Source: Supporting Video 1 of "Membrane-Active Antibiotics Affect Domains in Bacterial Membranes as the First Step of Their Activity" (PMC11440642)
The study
The authors use conventional and high-speed atomic force microscopy (AFM) to study how N-alkylamide 3d, a small cationic antibiotic combining features of a lipid and a peptide, acts on bacterial membranes. The membranes are made from full lipid extracts of Staphylococcus aureus and laid on mica in liquid; no living cells are filmed.

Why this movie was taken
It is a side-by-side comparison of the lipid membrane before treatment (left, 0 µg/ml) and with 5 µg/ml N-alkylamide 3d (right; this recording starts 19:50 min after the addition). There is no fluorescent marker: colour shows surface height, brighter being higher. Black is bare mica, dark yellow is membrane, the brighter yellow spots within it are lateral membrane domains, and the white spots are unruptured liposomes. High-speed AFM, about 1 s per frame; the printed clock runs from 0 to 105 s and gives the time resolution of imaging, not the time since addition. Scale bar 100 nm.

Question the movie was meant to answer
How do the membrane and its domains look and behave over time without the antibiotic and with it?

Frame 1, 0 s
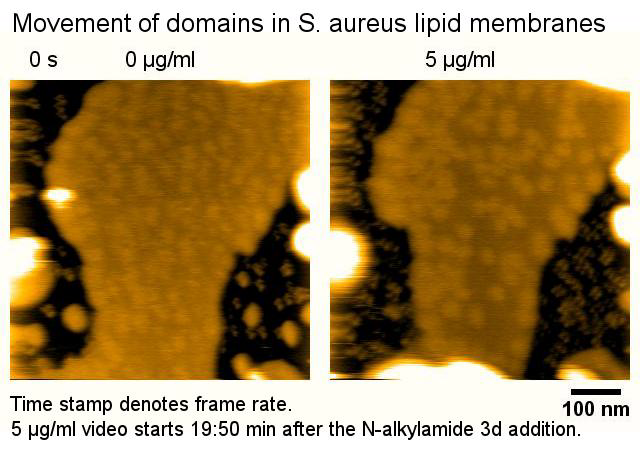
A patch of bilayer made from *S. aureus* lipids lies on mica, without proteins, cell wall or metabolism, so anything it does comes from lipid physics and the added drug. In a comparable *S. aureus* extract, the phospholipids were about two-thirds anionic phosphatidylglycerol and a quarter cationic lysyl-phosphatidylglycerol, with roughly a tenth cardiolipin, alongside glycolipids; its membranes held taller, highly mobile domains about 30 nm wide (PMC10328936). In living bacteria, lateral organisation of this kind helps position membrane proteins. The experiment asks whether cationic, lipid-like N-alkylamide 3d, which should be drawn to anionic headgroups and insert its alkyl chains, alters that organisation and the domains' mobility.

Without drug, the membrane is continuous and finely mottled, with small, low-contrast domains, roughly 20 nm across, crowded throughout. About 20 minutes into treatment, what appears from its matching outline to be the same patch is still intact, with no obvious pores. Its domains look somewhat larger, more distinct and less evenly spread against a lower surrounding phase. That suggests the drug has already changed lipid mixing or thinned the matrix, though scan contrast could contribute. Small discs on the bare mica beside the untreated patch are largely absent after treatment, where clustered specks prevail, possibly drug–lipid material. Mobility cannot be judged from one frame.

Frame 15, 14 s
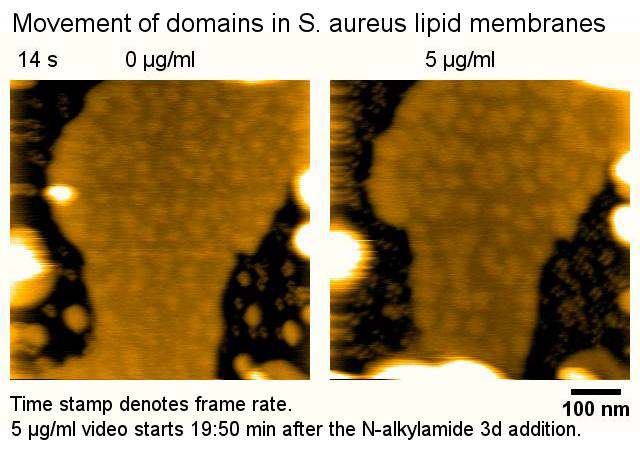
The domains move within both membranes, but those in the treated sheet move more slowly. Without drug, the interior pattern is replaced completely from one second to the next, so no domain there can be followed. With drug, roughly half of the pattern survives one second and a quarter survives three, and a fair number of domains can be matched between successive frames, shifting by about their own radius or less. Both lipid sheets are still fluid, yet after 20 minutes with the drug the domains seem to meet more drag, or to form and dissolve less quickly. Their slightly larger size alone should slow them only a little.

The bilayer edges hold their contours, and the rounded domains that line them keep their places, more clearly in the treated sheet. Adhesion to mica probably pins the edges and catches the domains touching them, while thermal motion carries the interior ones through a fluid matrix.

Treated domains end as discrete, rounded spots fairly evenly spaced in the upper part. Line tension would explain the rounding. Separation without obvious merging hints at electrostatic or dipolar repulsion, though that is a guess. The treated bilayer still shows no pore or edge retreat.

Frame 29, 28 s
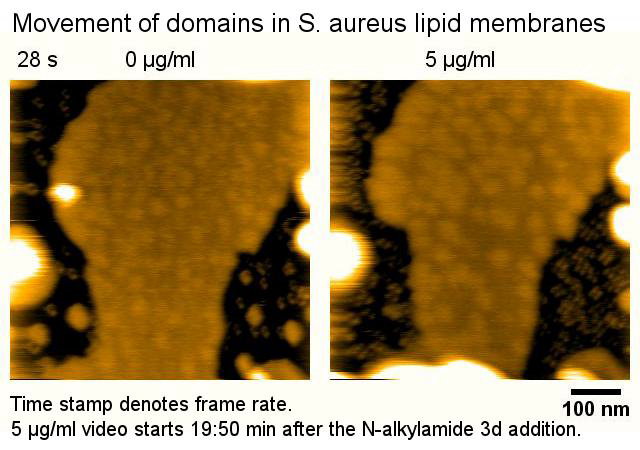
Both membranes are in a dynamic steady state: domains keep changing places, but neither population visibly coarsens or dissolves. With drug, the domains remain somewhat larger and slower than the untreated ones, so both differences probably arose during the roughly 20 minutes before this recording and are now being maintained.

The untreated interior is fully rearranged within each second, too fast to match any domain. The treated pattern fades over several seconds, keeping about half its arrangement after one second and a quarter after three, so some domains can be followed across a few frames. Even the untreated domains are slow compared with lipids: single lipids in fluid bilayers typically diffuse hundreds of nanometres in a tenth of a second, whereas a domain must stay roughly in place while the probe crosses it line by line. Friction with the mica and crowding probably hold domains back on both sides, and the drug adds to this, perhaps by stiffening the matrix or by coupling domains to their surroundings; that part is a guess.

The treated domains look less separate at 28 s than at 14 s, but this does not last as a trend. Some seem to touch, but lasting fusion is not evident. The treated bilayer still shows no pores or edge retreat.

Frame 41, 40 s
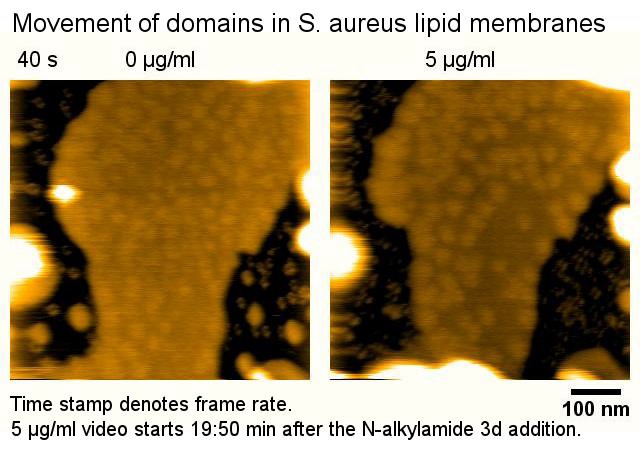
In the drug-treated bilayer, the domains are spread unevenly and keep redistributing, opening stretches of lower matrix that hold few domains. At 40 s one such stretch lies at the right of the upper neck, bordered by a loose arc of rounded domains. Domain-poor areas of varying shape also appeared on that side of the neck around 30 s and from 36 s on, so this is a fluctuation that recurs rather than progressive loss. These areas stay well above bare mica, so they are thinner or differently packed bilayer, not pores.

The untreated sheet stays filled with small domains; sparse spots there are gone by the next second, so no gap lasts. Slowness helps explain the contrast: treated domains take seconds to cross a gap, so an uneven distribution survives long enough to be seen. Slightly fewer, slightly larger domains also leave more free matrix.

Treated domains are distinct again, so their blurring at 28 s was probably imaging variation. Neighbours approach closely without clear lasting fusion, but the uneven spacing argues against strong long-range repulsion. The domains along the sheet's margin hold their places, so the gaps open in the interior.

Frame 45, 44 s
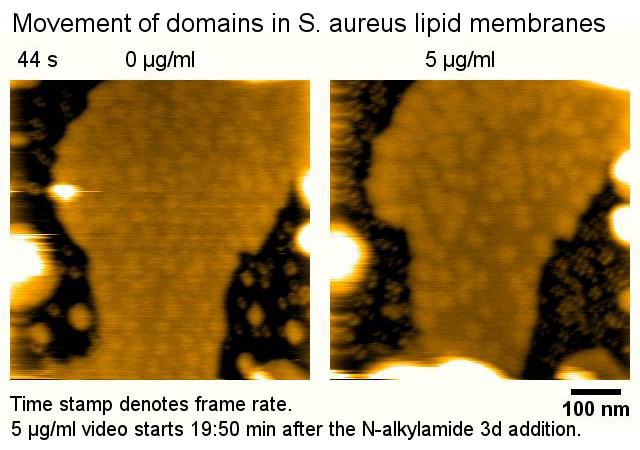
In the drug-treated bilayer, domains refill much of the empty stretch at the right of the upper neck within about four seconds, which supports reading it as a fluctuation rather than damage. The gap is already narrower at 41 s, still sparse but dotted with a few domains at 42 s, and largely occupied by 44 s. Lower matrix now shows mainly farther down the neck.

The neighbourhood changes around domains that hardly move: one on the right side of the upper neck can be followed throughout and stays within about 25 nm of its starting place. Refilling a gap roughly 100 nm across needs neighbours to travel only tens of nanometres, which fits such slow diffusion. Some domains could instead condense there from dispersed lipids, since I have not traced each newcomer back to the crowd.

Near the left shoulder, treated domains now crowd into lobed groups. Their outlines suggest contact, but whether they fuse or only jostle is unresolved. The untreated bilayer stays filled with small domains that exchange every second, so lasting swings in local density remain specific to the treated side. Both sheets keep their edges, and no pores appear.

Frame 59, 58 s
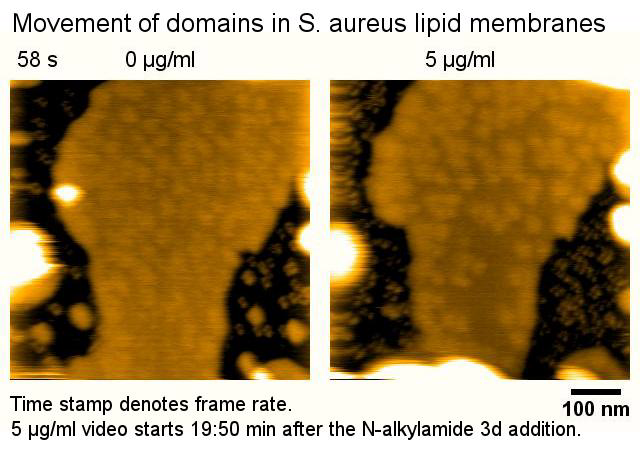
In the drug-treated bilayer, domains have left the middle of the neck, leaving much of it as lower matrix, while the broad upper part stays crowded. From about 46 s the right and lower neck is already sparse. Domains still scatter through the upper neck until about 53 s, but by 56-58 s the clear area reaches up to the shoulders, with a small cluster remaining on its left and crowded domains above it.

The rows of domains lining both sides of the neck do not take part: they stay where they are while the interior empties, so the clearing is bounded by a fixed border. Its sparse area shifts in shape but lasts roughly ten seconds, and the lower neck was never well filled in that time. Its recurrence in the neck hints at a local bias, perhaps weak attraction between domains, capture by the pinned margins or uneven mica contact, rather than purely random fluctuation. Where the domains went is unclear: the upper part does not visibly gain a matching number, so they may have joined neighbours, spread out or partly dissolved.

Untreated domains keep reshuffling while staying small and evenly packed. Both sheets hold their edges, and the drug has opened no visible pores.

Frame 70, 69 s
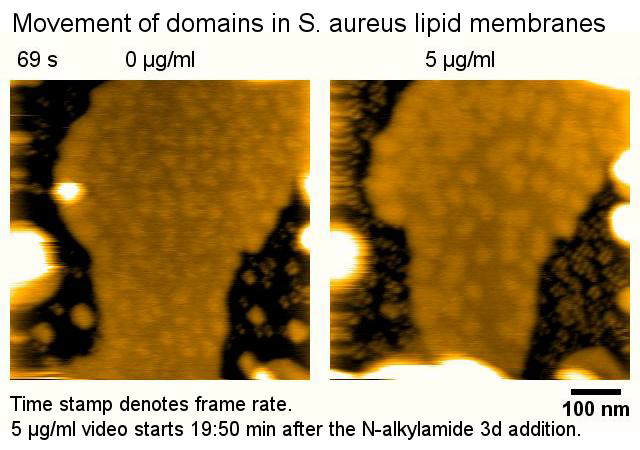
In the drug-treated bilayer, domains have spread back into part of the neck, so its clearing is partly reversed. The neck's middle is still mostly lower matrix at 60 s, isolated domains dot it by 62 s, and at 69 s several well-separated, rounded ones sit across its upper and left parts, while a strip right of its middle stays open. Meanwhile, open matrix appears among the domains in the middle of the broad part above. Domains and free matrix therefore exchange places across the sheet, although the neck's interior remains the sparser region and the domains along its margins stay put. Domains probably diffuse in from the crowded part, but local condensation is still possible.

The exchange is slow enough to follow in places: the treated interior keeps about half of its arrangement from one second to the next. Some treated domains look elongated or paired around 64-65 s, yet discrete rounded ones persist at 69 s without overall coarsening. Brief contacts, or movement during the line-by-line scan, would explain this better than lasting fusion.

Untreated domains stay small and densely packed and are fully rearranged every second, with no comparable clearings. The treated bilayer still shows no pores or edge retreat.

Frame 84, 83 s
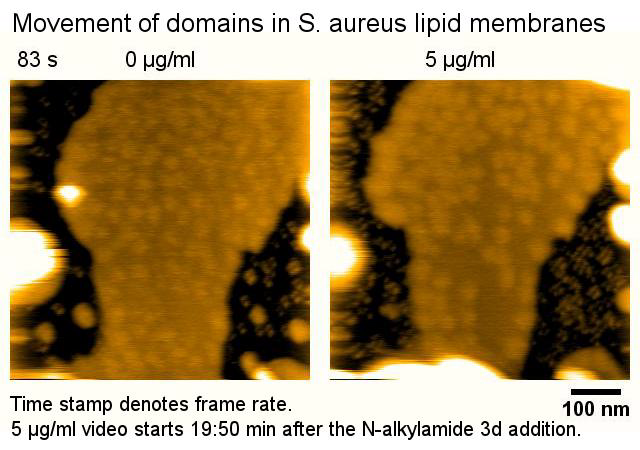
The drug-treated bilayer keeps exchanging crowded and domain-poor areas, with no net trend toward coarsening or dissolution. Free matrix lies among the domains high in the broad part at 71 s. By 74-76 s it opens through the middle of the lower broad part into the neck, and around 78 s it is widest near the upper neck. Domains then reoccupy much of that region by 81 s, and at 83 s the clearing lies mainly in the middle of the neck, with a loose chain of domains along its right side.

The clearings sit in the sheet's interior because the margin is occupied by domains that do not leave. Rounded high spots line the left lobe and both sides of the neck like beads and have kept their positions while the interior turned over many times. A taller rim or a tip effect would give a smooth band, so separate, stationary beads are better read as domains anchored where the pinned edge stops them diffusing. The untreated sheet has some too, so anchoring does not need the drug.

Untreated interior domains keep reshuffling but remain small and densely packed. The treated sheet still shows no pores or edge retreat, so over this interval the drug's visible effect is altered lateral organisation and slower rearrangement, not rupture.

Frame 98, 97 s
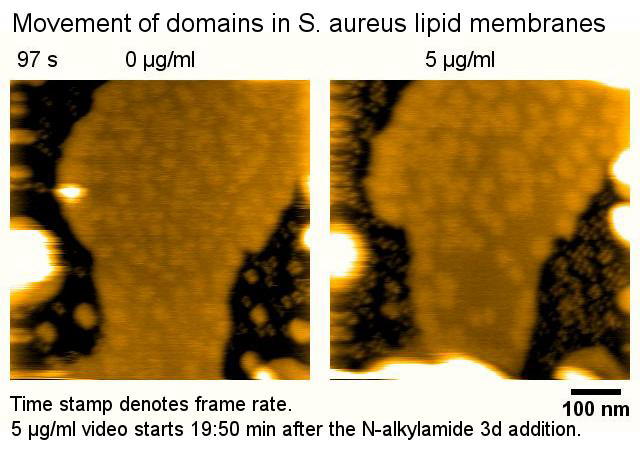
In the drug-treated bilayer, a clearing persists in the middle of the neck through most of this interval, changing outline rather than filling. Domains dot its left and middle at 85 s; by 88-90 s much of the neck is lower matrix; around 95 s a few domains sit on its left and in its lower part, but the centre stays open, and at 97 s a gap more than 100 nm across still lies in the upper and middle neck. A small group on the right side of the upper neck keeps roughly its place for about ten seconds, showing how slowly these domains move. Chance alone should spread clearings more evenly, so a local bias is likely: a narrow strip between two margins lined with anchored domains, or different mica contact, could favour this, but the cause is a guess.

Above the neck, treated domains gather into lobed groups at 92-95 s, yet many separate, rounded spots are seen at 97 s. This favours reversible contact over fusion, although not every domain in the crowd can be followed.

Untreated domains keep reshuffling within each second, small and evenly packed. The treated sheet still keeps its edges and shows no pores.

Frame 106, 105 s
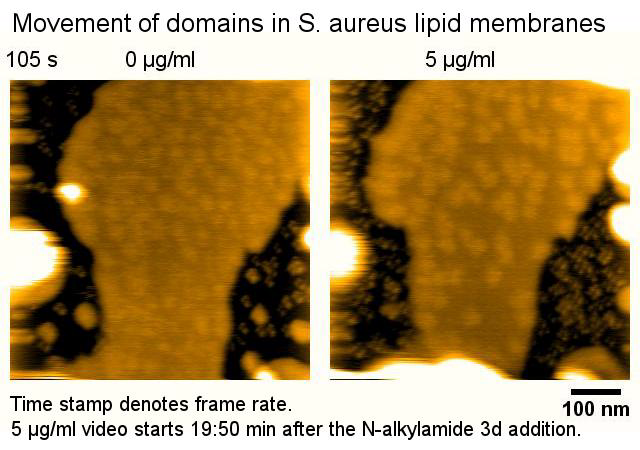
In the drug-treated bilayer, domains scatter back into the neck while free matrix opens above it, so the sheet ends the recording still exchanging crowded and sparse areas. The neck is sparse at 98 s; around 100 s domains form an arc across its lower part while the centre is still open, as it is at 101 s, but by 104-105 s separate, rounded domains occupy it and a band of lower matrix crosses the sheet near the shoulders. The clearing is therefore reversible, but the bias is real on average: over the whole recording the treated neck's interior holds about 380 domains per µm², against about 550 near the top of the sheet, a steeper difference than in the untreated sheet.

Over 105 s neither population coarsens or dissolves, and the treated sheet shows no pores or edge retreat. The treated domains are only about a tenth wider and slightly fewer, whereas their motion differs strongly: the untreated interior pattern is lost within a second, but the treated one takes several seconds to fade. The drug has therefore probably changed lipid mixing and slowed the domains, although no untreated sheet of the same age is shown. Disturbed lateral organisation could matter for membrane proteins in living bacteria, which this movie cannot test.

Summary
Bilayers made from *S. aureus* lipids contain slightly taller domains in a lower matrix, and thermal motion rearranges them within sheets whose edges adhere to mica. Throughout 0-105 s, the untreated membrane keeps small domains, roughly 20 nm across, densely and evenly packed, and its interior pattern is completely replaced within each second. The treated membrane, first seen here 19:50 min after N-alkylamide 3d addition, has domains that are about a tenth wider, slightly fewer and more distinct, and they move more slowly: about half the pattern survives one second and a quarter three seconds, and some domains can be followed for several frames. They are also less evenly spread. A gap in the upper neck is open at 40 s and largely refills by 44 s; the neck clears broadly by 56-58 s, is partly refilled by 69 s, stays open in its middle from about 87 to 101 s, and carries scattered domains at 105 s. Along the margins of both sheets, most clearly the treated one, rounded domains stay anchored throughout. Neither population coarsens or dissolves overall, and the treated sheet shows no pores or edge retreat. The drug, a cationic amphiphile, probably inserts among anionic lipids and changes their mixing, but the movie does not show insertion.

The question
The movie answers this largely. In appearance, untreated domains stay small, crowded and uniform (0, 28, 58, 83, 105 s), whereas treated domains are modestly larger, more distinct and unevenly spread, most plainly at 58, 83 and 97 s. In behaviour, domains rearrange on both sides, but the untreated interior keeps no recognisable arrangement from one second to the next, while the treated pattern takes several seconds to fade, at the same pace from 0 to 105 s. Slower motion, or slower turnover of domains, is therefore the clearest difference, and it lets conspicuous but reversible clearings last (40-44, 56-69, 87-101 s). The small size difference is not enough to explain it. Because the untreated domains outrun the frame rate, the movie gives only a lower limit to their speed. The onset is not filmed, and no untreated sheet of the same age is shown, so ageing or repeated scanning could contribute.

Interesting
First, treated domains touch and group (92-95 s) yet neither coarsen nor dissolve more than 20 min after addition. In a comparable *S. aureus* lipid membrane, another cationic antimicrobial, AMC-109, clustered the domains and dissolved them within about 5 min (PMC10328936). The slower, persisting domains here may be a milder or different outcome. I am fairly sure of the persistence, but the cause is a guess; compare doses and follow the whole time course at faster frame rates.

Second, domains at the edges do not move. Bead-like high spots line the margins of both sheets and keep their places while the interior turns over, so clearings can only open inside, and they favour the treated neck, where interior density is about 380 per µm² against 550 near the top of the sheet. Anchoring is well supported; why the neck is sparser is a guess. Map time-averaged domain density across patches of different shapes, supports and scan directions.

Third, small discs on bare mica persist beside the untreated sheet but are mostly missing in the treated recording, where clustered specks abound. The drug may dissolve or remodel small lipid patches that have much exposed edge, or its own aggregates may settle on mica, as AMC-109's do (PMC10328936). Confidence is low, since scanning could remove the discs and some specks exist without drug; film one area through drug addition with a vehicle control.

